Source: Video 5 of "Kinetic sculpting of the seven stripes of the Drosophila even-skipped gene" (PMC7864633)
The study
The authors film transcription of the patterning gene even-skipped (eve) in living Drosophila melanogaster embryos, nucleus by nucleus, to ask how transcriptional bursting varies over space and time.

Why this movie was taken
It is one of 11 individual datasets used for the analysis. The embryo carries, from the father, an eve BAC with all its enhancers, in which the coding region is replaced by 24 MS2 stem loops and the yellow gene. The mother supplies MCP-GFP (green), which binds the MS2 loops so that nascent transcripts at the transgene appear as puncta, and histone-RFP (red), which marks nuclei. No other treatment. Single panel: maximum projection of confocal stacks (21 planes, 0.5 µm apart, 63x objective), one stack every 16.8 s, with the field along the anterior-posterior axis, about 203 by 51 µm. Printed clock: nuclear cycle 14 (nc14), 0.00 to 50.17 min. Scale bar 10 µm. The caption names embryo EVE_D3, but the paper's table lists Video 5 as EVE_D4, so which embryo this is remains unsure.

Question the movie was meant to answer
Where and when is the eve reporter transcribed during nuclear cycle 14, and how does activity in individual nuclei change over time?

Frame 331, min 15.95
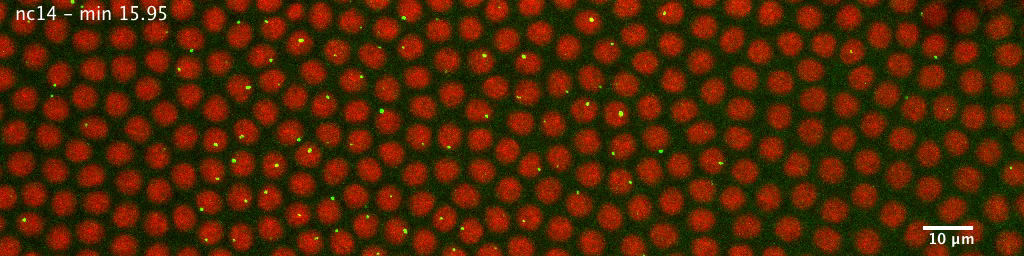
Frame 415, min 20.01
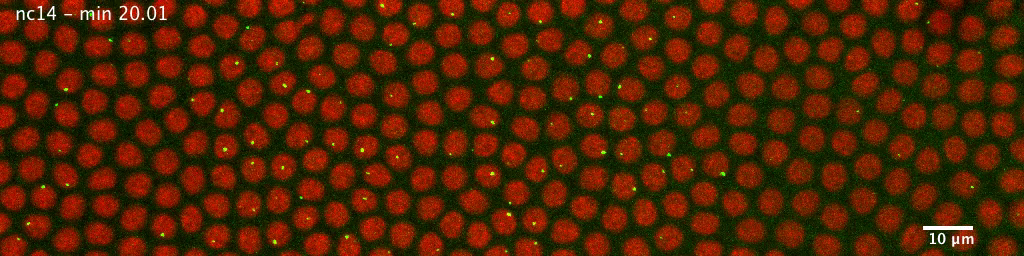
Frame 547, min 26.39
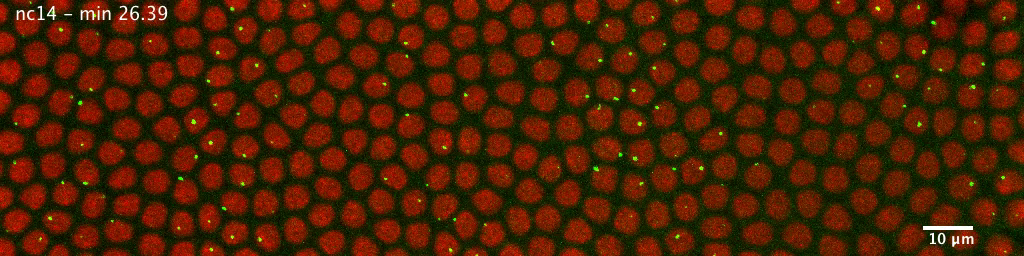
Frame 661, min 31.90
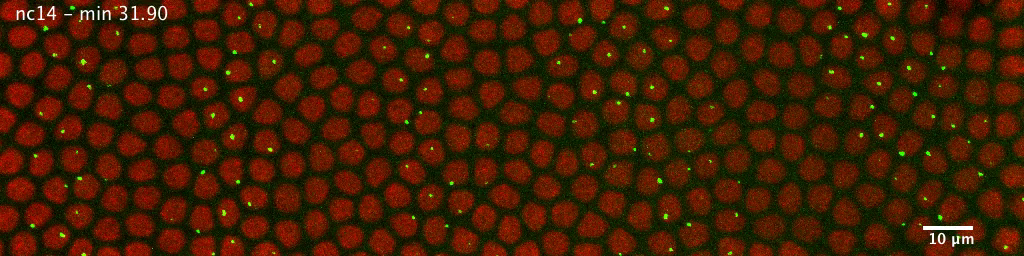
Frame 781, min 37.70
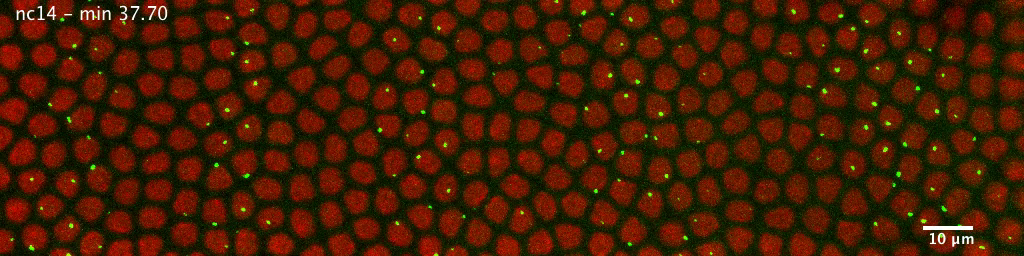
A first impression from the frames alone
Denser-end nuclei flow through an almost stationary stripe. Frames: nuclei here slide nearly 20 µm toward the middle from about 16 to 50 min, but after about 26 min the band moves only about 3 µm in the field. Nuclei on the side facing the middle tend to fall silent and those farther out start. Inference: the border shift and tissue flow are opposite and nearly cancel. This differs from the sparser end, where the band moves and the nuclei barely do. It could be coincidence or a fixed positional input not carried by the nuclei.

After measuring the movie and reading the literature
Nuclei drift backwards under a slowly shifting stripe
In this fly embryo, nuclei slide towards the tail while even-skipped stripes advance towards the head relative to them, so the most anterior stripes in view move little; this opposition was already described in 2006.

What is not shown comes first. No movie here alters nuclear flow, so whether the near-cancellation is a coincidence cannot be settled. The natural variation among six embryos points that way, but once a uniform drift of each embryo is allowed for, the test is indecisive and even changes sign without Video 5. Nor did I show nuclei passing right across the band.

The observation itself holds. Nuclei at the denser end slide 18.6 µm towards mid-field between 16 and 50 min. From 26 min they cover 12.3 µm while the first band advances 3.4 µm. Displacement fades to about zero at the other end, so this includes real compression of the nuclear layer and is not merely stage drift. Activity rises on the outer half of the first band (+0.30) and falls on the half facing the middle (-0.35; 31 nuclei), and all five bands in the field behave this way. Complete switches are few: four on, all on the outer half; five off, four of them on the inner half. The slip is about half a band width. 'Almost stationary' fits the third band better than the first, which moves at a third of nuclear speed; the source figure also draws it drifting posteriorly.

The biology is ordinary. By Table 1 the field holds stripes 3 to 7, and the denser end is anterior, at stripe 3. The source paper describes stripes advancing anteriorly across nuclei by gaining active nuclei on one flank and losing them on the other, and its figure supplement appears to plot this very embryo. The registered averages in its Figures 3 and 6 do not show this embryo's nuclear flow. Keränen et al. stated in 2006 that nuclear flow and expression flow counteract each other in the anterior and reinforce each other in the posterior. That covers both the slow anterior bands and their contrast with the sparser end.

The same slip appears in all five other movies, in 22 of 22 stripes by sign, though it is negligible for stripe 1 in Video 12. Near-cancellation in the field recurs only in Video 12, where nuclei also flow posteriorly. Stripe 3 slips at similar speed whether nuclei move posteriorly, hardly at all, or anteriorly. This speaks against active compensation, and more weakly against an input fixed in the egg.

I conclude that the effect is real and the two opposing flows were correctly named, but the phenomenon is known and largely plotted in the source. Coincidence is the likeliest reading of the near-cancellation, as inference only.

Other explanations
1. Positional input fixed in egg coordinates: predicts slope 0. Pooled slope is about 1 and stripe 3 ranges from -0.88 to +0.17 µm/min among 5 movies, but drift could produce this and the drift-free slope is indecisive. Not excluded; about 20%.
2. Active compensation (more slip where nuclei flow posteriorly): stripe 3 slips -0.32 in Video 5 and -0.38 in Video 3, where nuclei barely move, and -0.45 in Video 2, where they move anteriorly. Not supported; about 5%.
3. Field-edge truncation: may bias the first band, but the second and third, inside the field, also lag their nuclei. Not the whole cause.
4. Uniform stage or embryo drift: cannot give +18.6 to -1.2 µm in one field, nor motion relative to nuclei; a constant share of it is possible.
5. Bleaching, focus or display: spot counts rise to about 166 late, and the two flanks change in opposite directions.

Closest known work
PMC1794437 (Keränen et al. 2006; passages opened): pattern flow = nuclear flow + expression flow; for the genes analysed, eve included, expression flow always ran posterior to anterior and cell flow towards the middle, so 'in the anterior of the embryo the two mechanisms tend to counteract each other, while in the posterior they reinforce each other'. Same phenomenon and explanation. Differs: mainly fixed embryos with modelled nuclear motion. Left over here: only live per-nucleus numbers for one embryo.
PMC7864633 (source, opened): plots this embryo; does not discuss the cancellation.
PMC10948998 and PMC5633203: listing openings only, not opened. Lim et al. 2018: cited by the source, not read.

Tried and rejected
Pooled slope as proof of a carried input: rejected, since uniform drift mimics it and the drift-free slope is 1.00 ± 0.53, or -0.92 ± 0.95 without Video 5; with a narrower stripe window it was 2.05. Stripe 6 alone gave slopes from 0.37 to 0.91 depending on settings. Passage of whole nuclei through the band: candidate histories in only 5 of 31, 0 of 35 and 1 of 33 nuclei of the first three bands. Literature searches returned nothing closer than Keränen et al..

